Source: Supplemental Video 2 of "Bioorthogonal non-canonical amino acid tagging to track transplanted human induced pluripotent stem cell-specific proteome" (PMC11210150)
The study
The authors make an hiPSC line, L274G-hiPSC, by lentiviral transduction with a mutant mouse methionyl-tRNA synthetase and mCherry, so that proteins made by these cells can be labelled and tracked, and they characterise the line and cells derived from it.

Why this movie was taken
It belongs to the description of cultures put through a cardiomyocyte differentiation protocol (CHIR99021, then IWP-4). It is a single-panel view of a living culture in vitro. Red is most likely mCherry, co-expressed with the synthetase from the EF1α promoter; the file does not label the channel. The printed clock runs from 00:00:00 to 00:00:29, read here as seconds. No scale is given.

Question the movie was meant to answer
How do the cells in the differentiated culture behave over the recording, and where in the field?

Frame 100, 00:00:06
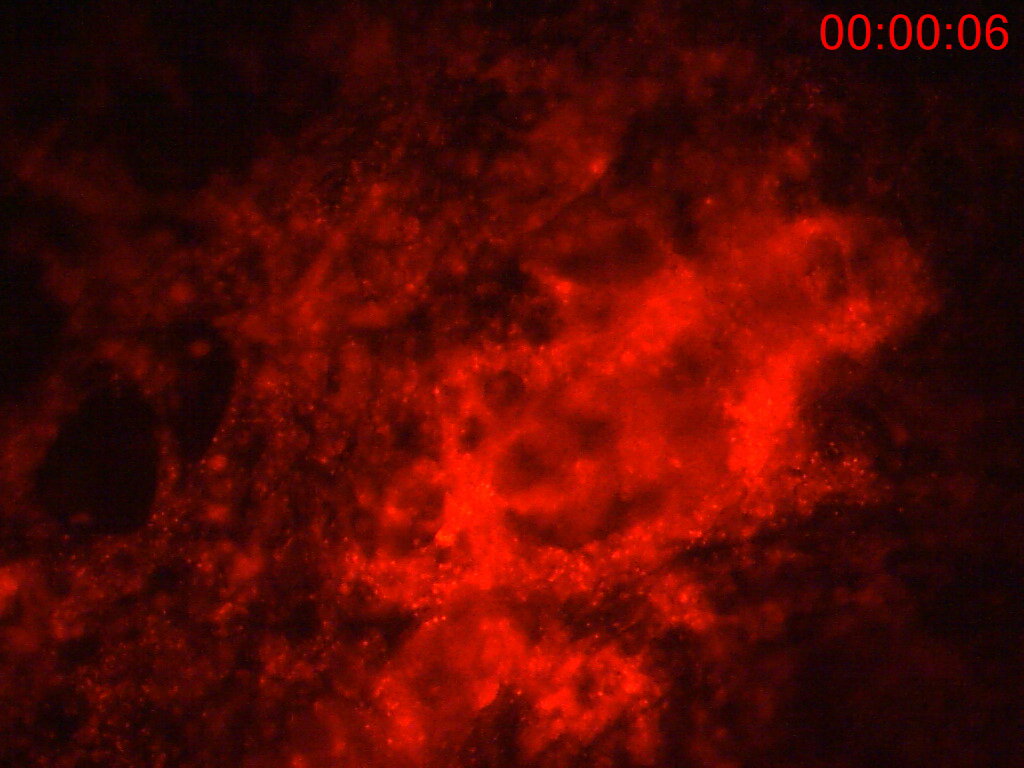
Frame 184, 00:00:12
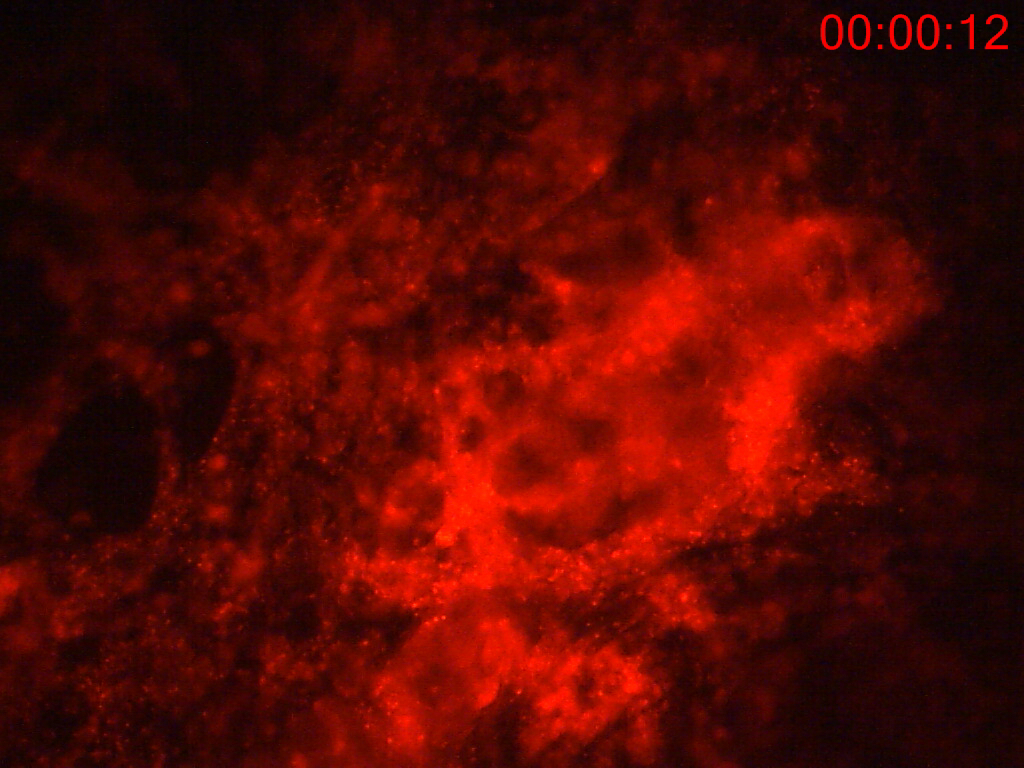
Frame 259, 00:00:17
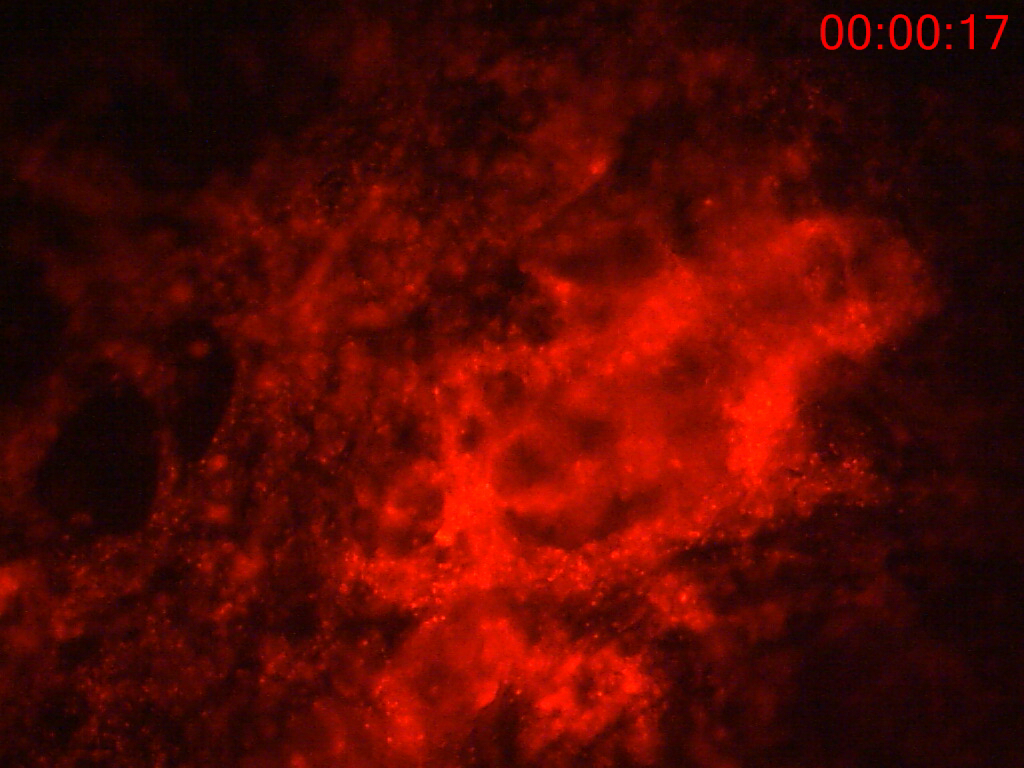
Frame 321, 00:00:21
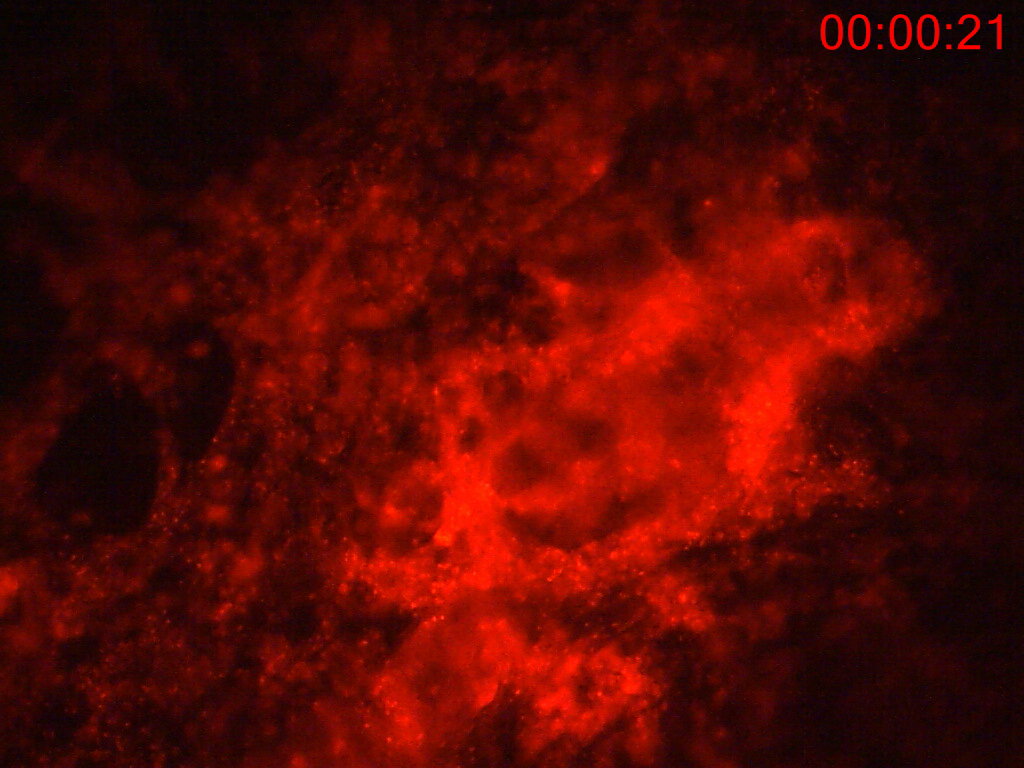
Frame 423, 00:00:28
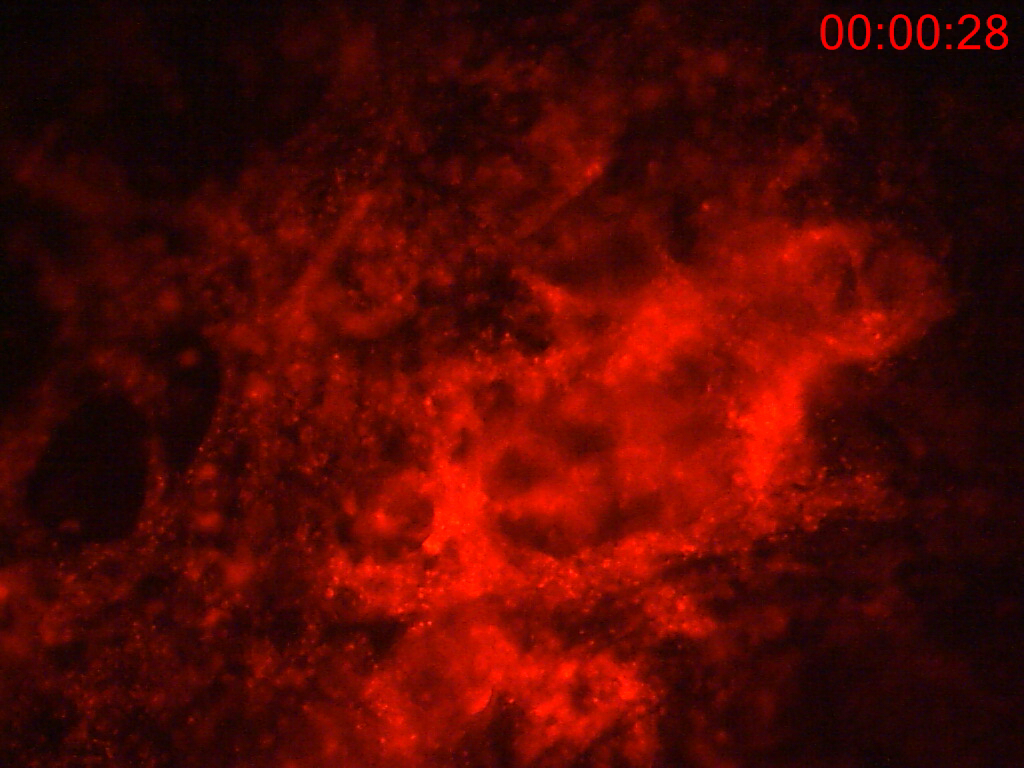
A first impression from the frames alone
Beat interval changes in apparent steps, not smoothly. Seen: the intervals between onsets group as about 3.1-3.2 s (two), about 2.5-2.6 s (three), about 2.0-2.1 s (two), then about 2.3-2.5 s (three). Each plateau is flat to within roughly a frame or two, and the jumps between plateaus are several frames. A warming or light effect on one pacemaker would more naturally give a gradual slide. The shortened phase keeps nearly the same number of frames at all rates, which argues against a changing acquisition rate as the cause. Inference: a switch between competing pacemaker sites, a changing exit ratio from a hidden faster source, or a pacemaker with preferred rates. With only ten intervals, a smooth drift plus noise is not excluded.

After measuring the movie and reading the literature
Lab-grown heart tissue changes beat rate unevenly
In one 30-second film of heart muscle grown from stem cells, the gap between beats fell from about 3.2 to 2.05 seconds and then rose to 2.4 seconds, mostly in three uneven jumps, while all 11 measured beats crossed the view in nearly the same direction; ten or eleven gaps with irregular frame timing cannot show whether the tissue has separate preferred rates.

No test available here can settle the cause: that needs voltage or calcium mapping, a light-off comparison, true timestamps and minutes of recording. What follows rests on 11 onsets in one film.

The red-labelled sheet contracts as one unit, at a strikingly unsteady rate. Tracking confirms ten intervals of about 3.2, 3.1, 2.5, 2.5, 2.5, 2.1, 2.0, 2.4, 2.4 and 2.4 s, the grouping the first reader saw, with a CV of 15%. Contraction lasts about equally long at every rate, so diastole carries the variation and a changing frame rate does not explain it.

Are these steps? Against a smooth curve with independent noise, such flat groups arise in 0.5% of simulations; yet 21% of series with the same increments reshuffled look as flat, and AICc prefers the curve. Two pixel-level facts weaken the plateaus. The beat under way at frame 1 implies an earlier interval of about 45 frames, against 48 for the next. The beat at frame 138 seems to have lost about 2 frames; restoring them makes the second plateau decline, 39, 38, 37. With both corrections, random walks look as flat 5-17% of the time and reshuffled increments 6%. Equally, true plateaus with 0.7 frame of timing noise would look this loose 41% of the time. Three large changes out of nine survive; flat levels are neither shown nor excluded.

A switch of pacemaker should alter how the wave enters. All 11 beats run from lower left to right, and the same code detects a synthetic reversed or turned wave. Against this reading, maps are slightly more alike within levels (P 0.017) and the wave angle follows the interval (rho 0.81), across only 6.6 degrees. Incomplete relaxation could do that; so could a small shift of path. Distant sites entering from one side would stay hidden, and motion maps are not electrical maps. Integer exit ratios fit no better than chance.

The plainest account, inferred, is one upstream source with a fluctuating diastolic rate, perhaps disturbed by light or handling.

The wild-type film is steady: 18 intervals, about 3% CV. It differs in line, dish and imaging, so it checks the method only.

The source paper uses the film only to show contraction. Interval fluctuation and abrupt pacemaker moves are known in cardiac cultures, although stem-cell-derived clusters can average near 2% CV. This is a vivid, short case of a known behaviour.

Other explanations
1. Response to excitation light, warming or handling (about 25%). For: rate rises after recording begins; wild-type phase-contrast film is steady. Against: rate later falls back, light presumably still on, and change is uneven. Needed test, light-off or transmitted-light film of this dish: not available.
2. Switch between pacemaker sites (about 10%). For: abrupt origin changes are documented in monolayers (PMC9541716; PMC8920264); small level-linked change of map and angle. Against: no reversal or turn in 11 of 11 beats. Two distant sites both entering from lower left would look alike.
3. Changing exit ratio from a hidden faster source (about 2%). Best common period 5.25 frames, rms 0.11 cycle; random levels do as well 39% of the time.
4. Frame loss or clock artefact as the whole cause (about 5%). About 2 frames probably lost at beat 138; losing 10-17 frames only in rest is implausible but not excluded.
5. Smooth drift plus independent noise (about 3%): P 0.5-3%, though AICc favours it.

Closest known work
Nearest: PMC9541716 (passages opened): murine cardiomyocyte monolayers with long-range-correlated intervals and a site of origin prone to abrupt changes. Same: spontaneous, non-random interval changes in a cardiac sheet. Differs: mouse, electrode arrays, 15 min, origin moves. Left as new: only that in one human film three large interval changes occurred with the path nearly unchanged.
PMC8920264 (passages opened): pacemaker translocations in stem-cell-derived cultures, with stable runs between. Measures place, not interval levels.
PMC6773847 (passages opened): beat-rate variability in hESC/hiPSC embryoid bodies, mostly ellipsoid Poincare plots, mean CV 0.020 for hESC; much steadier.
PMC6403385 (passages opened) and PMC5106508 (passages opened): scaling of hiPSC-CM intervals; no step levels in passages read.
PMC8178324 (passages opened): cluster vs single-cell intervals and CV.
None found describing discrete interval levels with an unchanged path; ten searches of titles and abstracts only.

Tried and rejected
Change of frame rate: rejected, half-width near constant. Repeated frames and bleaching: none or about 1%. Pacemaker reversal or turn within the field: rejected in 11 of 11 beats, with positive control; small angle change (10.9-17.5 degrees) remains unexplained. Conduction slowing with rate: right-left delay rho -0.24, P 0.51; gradient size rho -0.27, P 0.45; nothing claimed. Hidden-source ratios: no better than chance. Contraction longer after shorter intervals: rho -0.68 to -0.82, but distorted by probable frame loss and incomplete relaxation, not pursued. Searches found no direct test of light on opsin-free hiPSC-CM beating.

